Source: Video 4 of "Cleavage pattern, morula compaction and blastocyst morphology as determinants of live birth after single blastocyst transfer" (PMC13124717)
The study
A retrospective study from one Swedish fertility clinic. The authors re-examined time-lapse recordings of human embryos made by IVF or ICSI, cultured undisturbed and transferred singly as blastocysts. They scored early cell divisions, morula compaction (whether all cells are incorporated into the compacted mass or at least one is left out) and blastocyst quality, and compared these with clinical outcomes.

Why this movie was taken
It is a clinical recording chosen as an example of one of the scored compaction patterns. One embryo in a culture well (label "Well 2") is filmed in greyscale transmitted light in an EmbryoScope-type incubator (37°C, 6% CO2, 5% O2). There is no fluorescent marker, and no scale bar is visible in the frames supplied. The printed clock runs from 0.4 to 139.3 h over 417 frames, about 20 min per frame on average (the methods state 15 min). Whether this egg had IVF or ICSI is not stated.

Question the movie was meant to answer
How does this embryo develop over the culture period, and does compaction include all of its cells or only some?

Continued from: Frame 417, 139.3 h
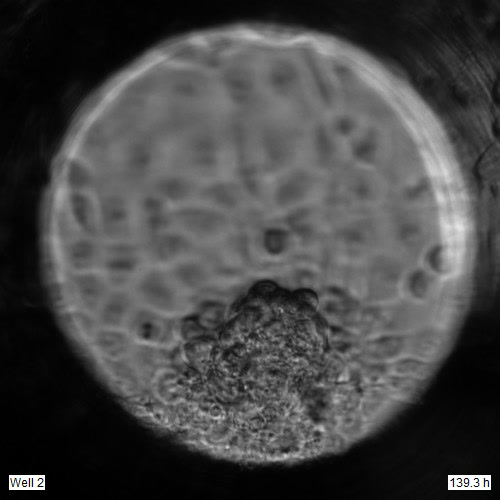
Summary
A fertilized human egg divides its stored cytoplasm without growing. Its cells then adhere, form an epithelium that pumps fluid into a cavity, and finally leave the zona. Two pronuclei were faintly visible by 6.7 h and clear by 8.1 h. The first cleavage was complete by 20.5 h, and the second, third and fourth rounds began at about 30.9, 41.6 and 60.6 h, giving about eight cells by 49.2 h and roughly 14 to 16 by 67.3 h. The long gap before the fourth round coincides with the stage of major genome activation known from other embryos. The cells compacted most decisively between 81.6 and 84.0 h, probably through E-cadherin adhesion and actomyosin tension. Pockets opened between cells around 90 h and became clear cavities from about 93 to 96 h. By 104.6 h a thin trophectoderm surrounded a large blastocoel and a compact inner cell mass. Ion-driven water entry behind tight junctions probably stretched this wall and thinned the zona. The blastocyst collapsed inside the zona at 118.6 to 119.0 h, refilled within little more than an hour, and emerged through a constriction at about 120.3 to 123 h. It collapsed again at 127.6 h, now outside the zona, largely refilled by 132.0 h and stayed inflated to 139.3 h.

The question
The movie shows clearly that this embryo develops from one cell to a hatched blastocyst, but it answers the compaction question only partly. Full compaction is favoured. Most cells, possibly all, join the mass by 84.0 h. One lower-right cell keeps a bulging outer face but does not pinch away. Two lower cells still distinct at 89.7 h border a gap that later looks like fluid, and lobes that swell outward at about 92 to 93.5 h flatten into the outer layer, so all probably joined the trophectoderm. In two sister recordings from the study, left-out cells are large and rounded, and sit beyond deep clefts for hours; nothing like that persists here. The collapse at 119 h reopened the space under the zona and showed only a few rounded bodies on the embryo surface, mostly smaller than trophectoderm cells. These could be polar bodies or fragments, but a small excluded or extruded cell is not ruled out. Other work separates cells never included from cells extruded later [PMC9883889], and a single focal plane could hide either.

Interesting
Contacts broadened at about 76 to 78 h, then borders sharpened by 81.0 h as smaller profiles appeared, before firm compaction by 84.0 h. Decompaction and recompaction are recorded in other human embryos [PMC9883889]. Mitotic rounding may briefly undo adhesion here, though focus could contribute. Confidence is low to moderate. Imaging membranes, DNA and E-cadherin in 3D in donated embryos would test this.

Separate pockets appeared to become one cavity, leaving a bridge from the inner cell mass that thinned to a strand by 100.3 h, with a fine strand visible again from about 105.3 h. Strings across the cavity were seen in about four-fifths of human embryos in one study [PMC10366360]. This one could be leftover adhesion or an active projection. Confidence is high that a bridge existed and low about its role. Actin imaging and laser cutting would test for tension.

The blastocyst collapsed twice, losing perhaps two-thirds of its volume each time, beyond the 50% used elsewhere to define collapse [PMC6993169]. It refilled in little more than an hour inside the zona, but needed about 4 h after hatching, when it had a larger cavity to fill. The zona already looked interrupted at the first collapse, on the side where the embryo soon emerged, so a breach may have come with that event or just before it. Confidence is high for both collapses and for emergence, and moderate for a junctional leak as the cause. A fluorescent tracer during collapse, and ouabain to block Na+/K+-ATPase during refilling, would test it.

